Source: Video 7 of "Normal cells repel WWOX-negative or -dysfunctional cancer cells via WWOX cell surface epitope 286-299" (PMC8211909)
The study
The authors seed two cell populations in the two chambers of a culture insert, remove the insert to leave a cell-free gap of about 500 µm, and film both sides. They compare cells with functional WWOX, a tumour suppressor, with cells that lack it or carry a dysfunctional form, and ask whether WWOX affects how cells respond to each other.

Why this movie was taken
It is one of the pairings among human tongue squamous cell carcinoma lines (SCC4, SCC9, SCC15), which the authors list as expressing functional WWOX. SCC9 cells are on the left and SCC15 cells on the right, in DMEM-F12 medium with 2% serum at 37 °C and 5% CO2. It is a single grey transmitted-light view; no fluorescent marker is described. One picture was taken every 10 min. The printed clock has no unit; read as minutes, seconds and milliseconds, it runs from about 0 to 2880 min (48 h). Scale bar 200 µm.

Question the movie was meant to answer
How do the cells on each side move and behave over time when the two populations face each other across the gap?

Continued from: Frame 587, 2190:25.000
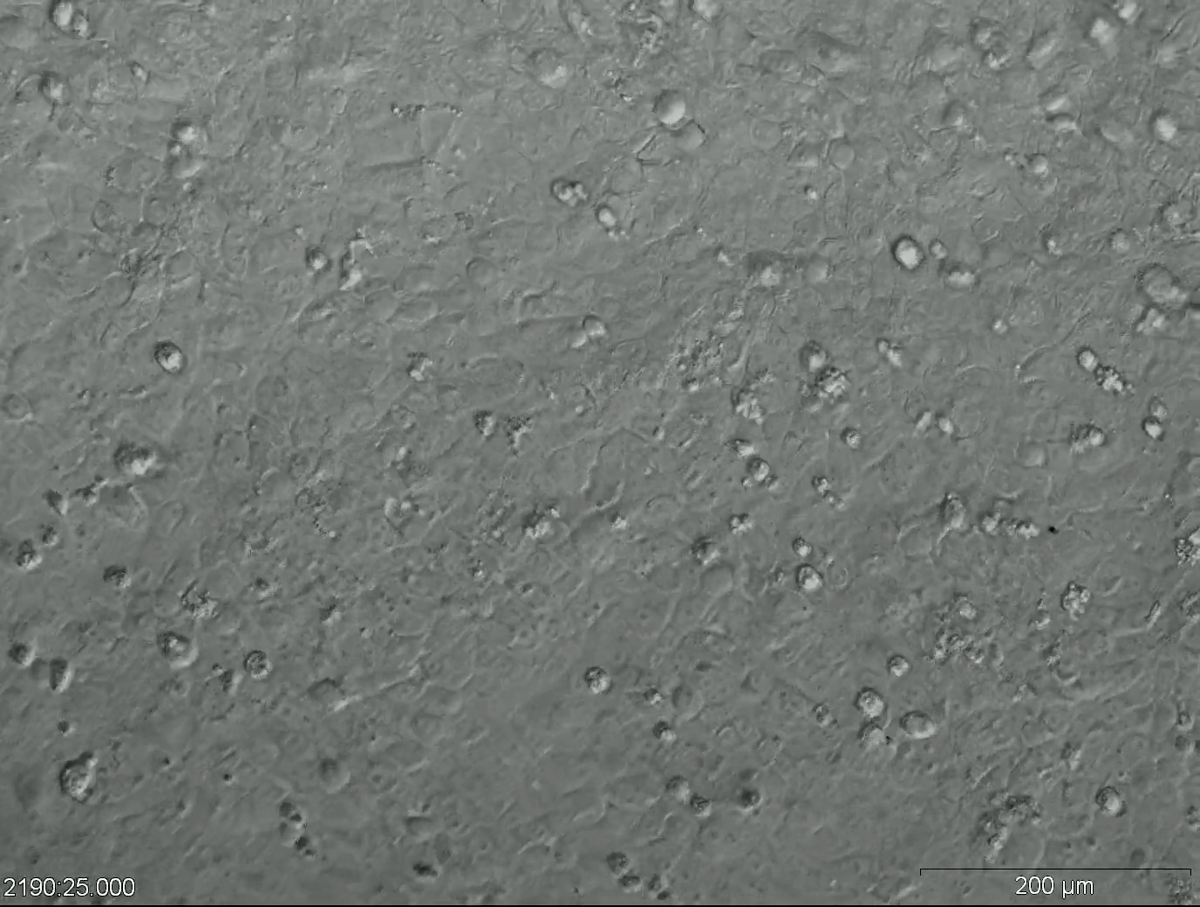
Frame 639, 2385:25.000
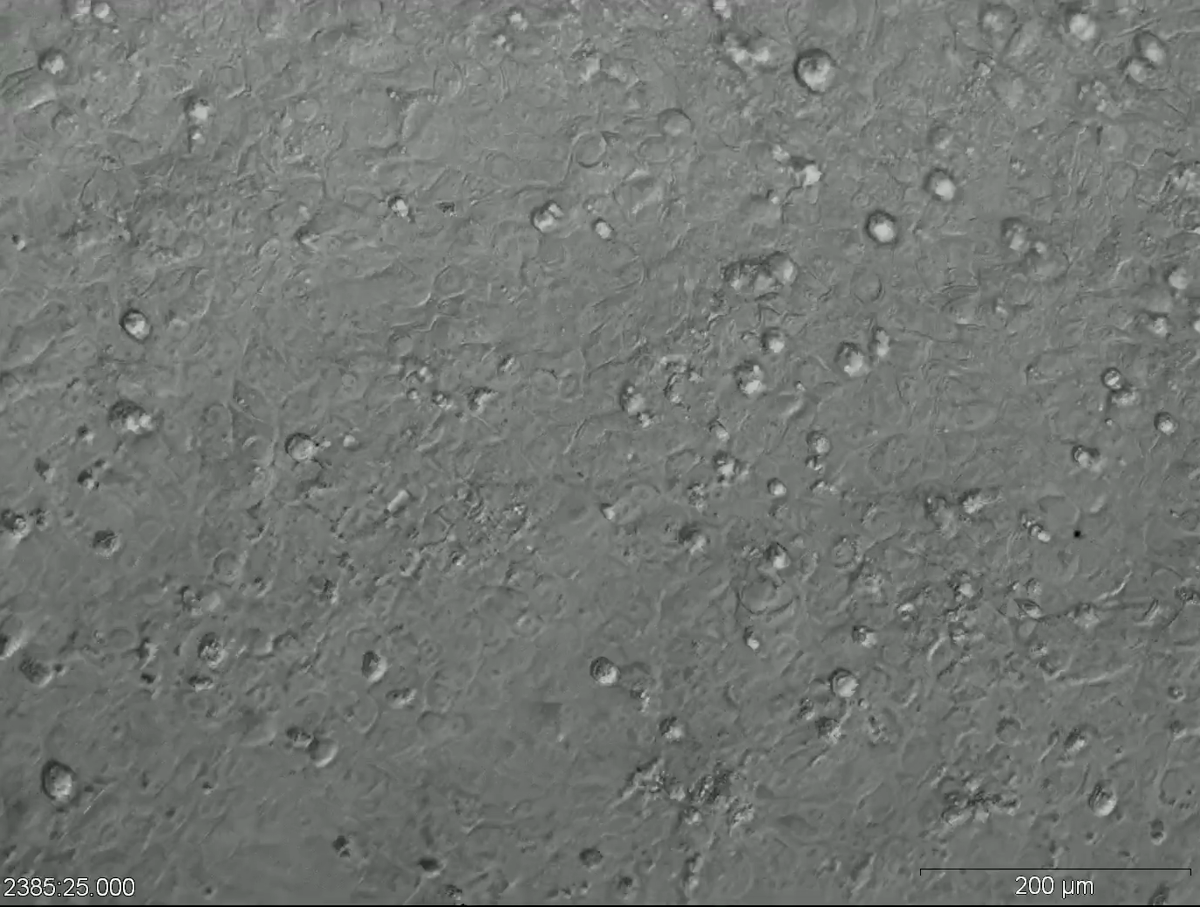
Cells keep dropping out of the SCC15 layer, now in a sequence that fits lytic death. One broad, flat cell in the leading half contracts into a raised wedge by 2220 min and is round and granular by 2280 min. A smooth, clear body about 25 µm across swells beside it, then fades between 2310 and 2385 min. Lower down, a crumpled cell goes through similar stages and ends as irregular pieces. The clear bodies are probably large, fluid-filled blebs from failing membranes, although they could be swollen neighbours. Late on, a granular patch roughly 90 µm wide forms low in the layer, suggesting several cells failing together. No bare hole opens.

Directed flow has largely given way to local rearrangement. Several cells in the leading half move 25–36 µm, more along the layer than across it, while an upper central one moves about 25 µm the opposite way along it and some lower cells barely shift. Crowding or uneven pulling could cause this; stage drift cannot.

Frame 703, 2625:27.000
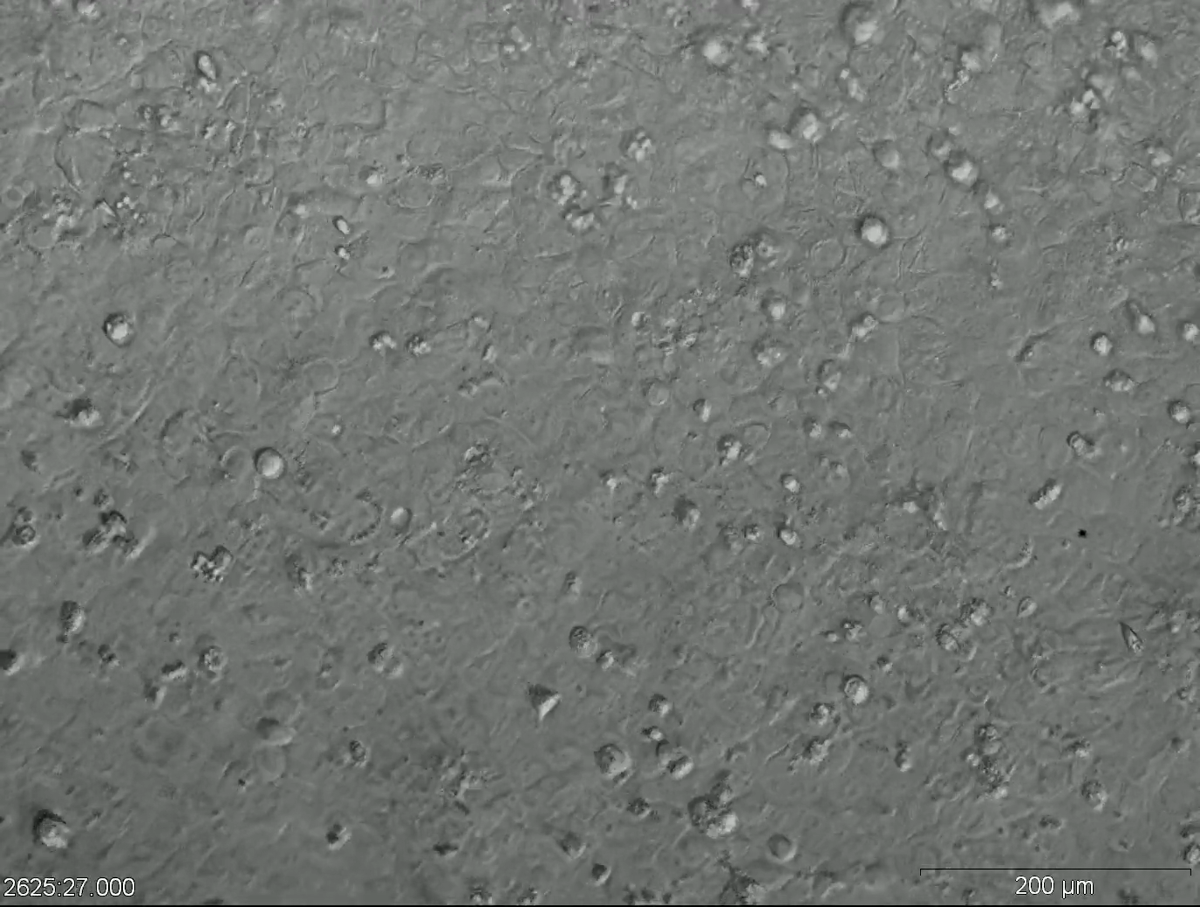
Cell death continues across the SCC15 layer without opening a bare hole. One smooth, clear body becomes taller until about 2460 min, contracts into a wedge by 2505 min and is a blebbed cluster from 2535 min onward. Some clear bodies are therefore probably whole failing cells, not just blebs as I favoured; another, beside a granular cell, simply vanishes between 2535 and 2580 min. The low granular patch compacts into a small blebbed cluster, fitting several cells collapsing together. New granular debris appears high in the layer from about 2460 min. A sharp triangular cell raised from the sheet in the last 45 min may be starting the same sequence.

Movement stays local. One round cell in the leading half moves about 27 µm in the former direction of advance, another about 37 µm mainly along the layer, and a round cell further up barely moves. A large upper cell appears to reverse late, moving roughly 50 µm, probably because it is loosely held. Reduced serum and crowding could both contribute to the losses; direct contact with SCC9 is less likely here, because the boundary has moved out of view.

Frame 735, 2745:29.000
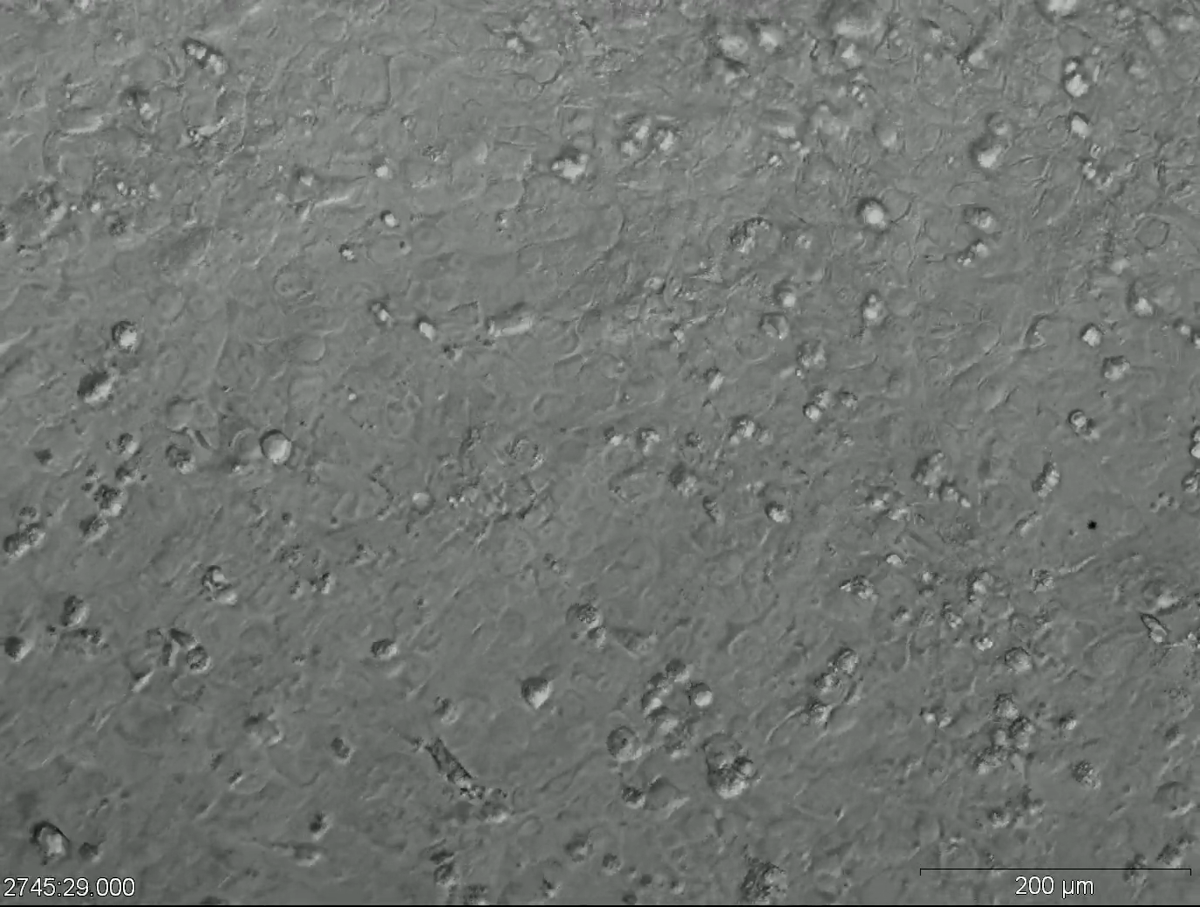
SCC15 cells are still failing within the closed layer, now in its central and lower parts, well behind where its front left the view. In a low central cluster, a smooth, clear body swells by about 2685 min, enlarges by 2715 and has collapsed among irregular pieces by 2745, again fitting lytic death. A second clear body nearby has narrowed but persists. Nearer the leading side, a granular patch contracts into a dark, jagged strip about 60 µm long by 2685 min and then holds, probably several failing cells pulled together. Another flat cell draws up into a raised ridge in the last 30 min.

The triangular cell keeps its shape for over an hour, then becomes rounder without blebbing, so its fate stays open. Most trackable round cells move only 8–25 µm without a shared direction of advance, so collective advance has not resumed. No bare hole opens; surviving neighbours probably still cover the sites.

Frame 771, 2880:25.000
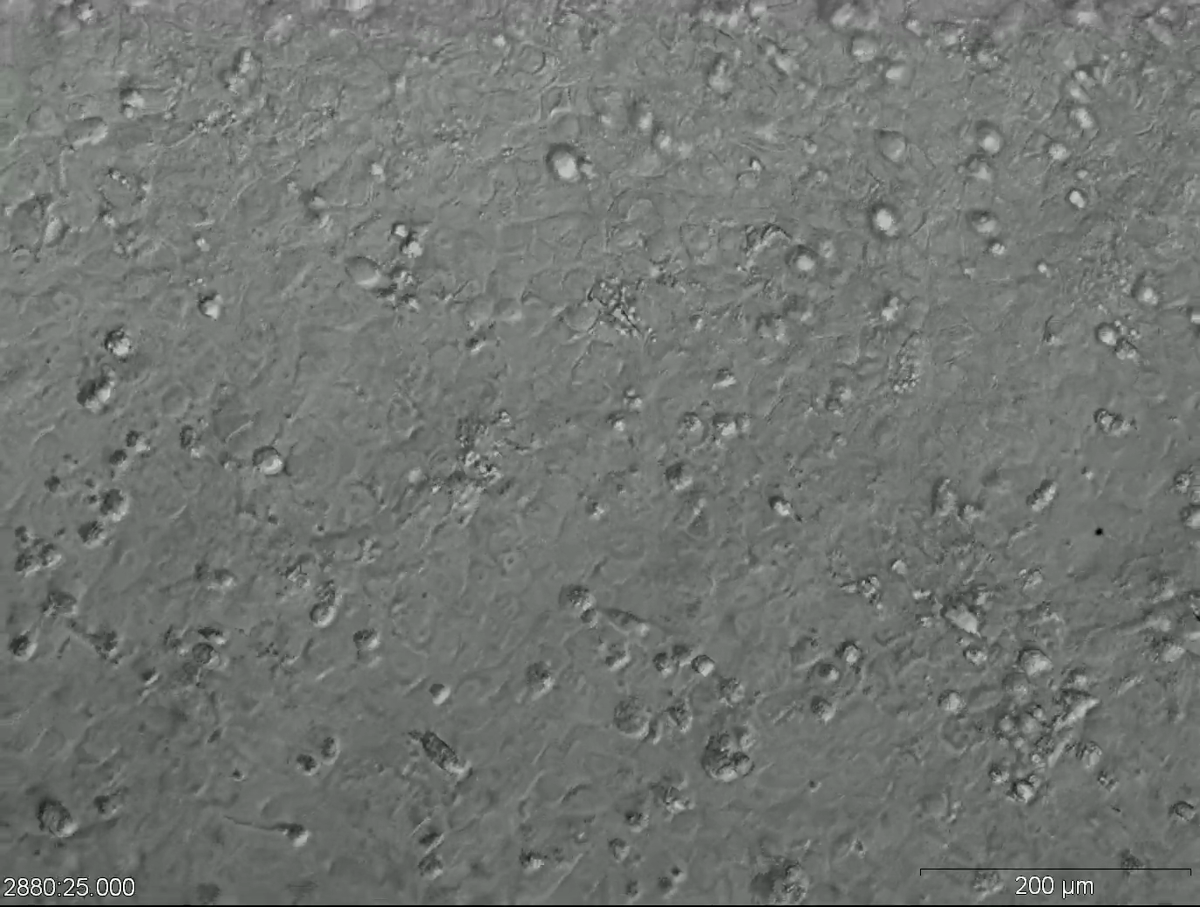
At the end of filming, SCC15 cells are still failing in patches while the layer stays closed and makes no further collective advance. Mid-layer, scattered granular material draws into raised strands by 2790 min, then into a compact blebbed heap, fitting contraction and fragmentation of dying cells. Two fresh granular patches appear higher up by about 2835–2850 min. In the rear part of the layer, low clusters grow into rough, jagged masses. Raised and blebbed material now covers about twice the area it did at 1770 min, so losses have built up over the final 18 hours, although rounded dividing cells are counted too.

The jagged strip shortens by 2805 min, and the triangular cell becomes granular, now favouring death, though neither is proven. A large smooth round cell also turns irregular from about 2805 min.

Most trackable cells shift only 5–20 µm without a shared direction. SCC15 therefore crossed as a sheet, displaced SCC9 out of the view and then stalled. The movie cannot show where the boundary came to rest, or whether WWOX, cell density or low serum shaped this outcome.

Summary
SCC15 cells moved as a joined epithelium, while SCC9 cells moved mostly as individuals and were then displaced. After release, the packed SCC15 border flattened and drew back slightly, and taut edges formed, probably under actomyosin tension. From about 45 min lamellae extended, and until about 270 min local stretches led and stalled. The whole front then advanced, with followers recruited by about 390 min. It peaked near 50–70 µm/h between 705 and 885 min and had crossed most of the gap by 1020 min. Tissue further back lagged, so the sheet stretched. This fits traction at the border passed rearward through junctions, with spreading and perhaps division supplying area.

A few SCC9 cells crawled into the gap, but no collective front formed. As SCC15 neared, from roughly 800 min, SCC9 cells gave ground, those nearest SCC15 moving most, so their population was compressed. The boundary passed out of view between about 1455 and 1665 min, leaving a layer that traces back to SCC15. Flow slowed from about 1395 min and became local rearrangement by about 2385 min. From about 1800 min, patches of cells in this layer contracted, swelled or blebbed, probably dying, while it stayed closed.

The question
The movie answers this largely. SCC15 closes most of the gap as a sheet and SCC9 contributes little (frames at 90 and 1020 min). On meeting, the fronts form no stable boundary: SCC15 keeps advancing, and the SCC9 cells that can be followed stay ahead of it instead of being overrun (1020 to 1395 min). Far SCC9 cells barely move at first, so this is not stage drift. By 1770 min the SCC9 side is out of view, and the late frames (2190 and 2880 min) show a layer derived from SCC15, unless some flat SCC9 cells lie hidden beneath it. The boundary's final position and SCC9's fate are unknown. Without WWOX-deficient or single-line controls, neither recognition between the lines nor a role for WWOX can be inferred.

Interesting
First, SCC15 border tension preceded migration, and concave stretches later caught up. Tension may temporarily restrain the edge until protrusion and traction dominate. I am fairly sure of the motion but not of the mechanism. Live actin and myosin reporters, traction-force microscopy and mild myosin inhibition would test it.

Second, SCC9 yielded in a graded way, and a lone flat cell turned back while the thick SCC15 edge was still about 50 µm away. Pushing by the denser sheet fits, because denser epithelia displace sparser ones in other work (PMC9276766); unseen lamellae or a secreted signal could explain the early turn. I am confident of the displacement, less so of its cause. Differently labelled lines, matched densities, SCC15-conditioned medium and an SCC9–SCC9 control would separate these.

Third, SCC15 cells failed in clusters, yet no bare hole appeared. Neighbours may seal each site, and death may spread locally or follow crowding or low serum. Loss is likely; its type and the sealing are uncertain. Membrane-permeability dye, a caspase reporter, E-cadherin imaging, and varied serum and density would test this.

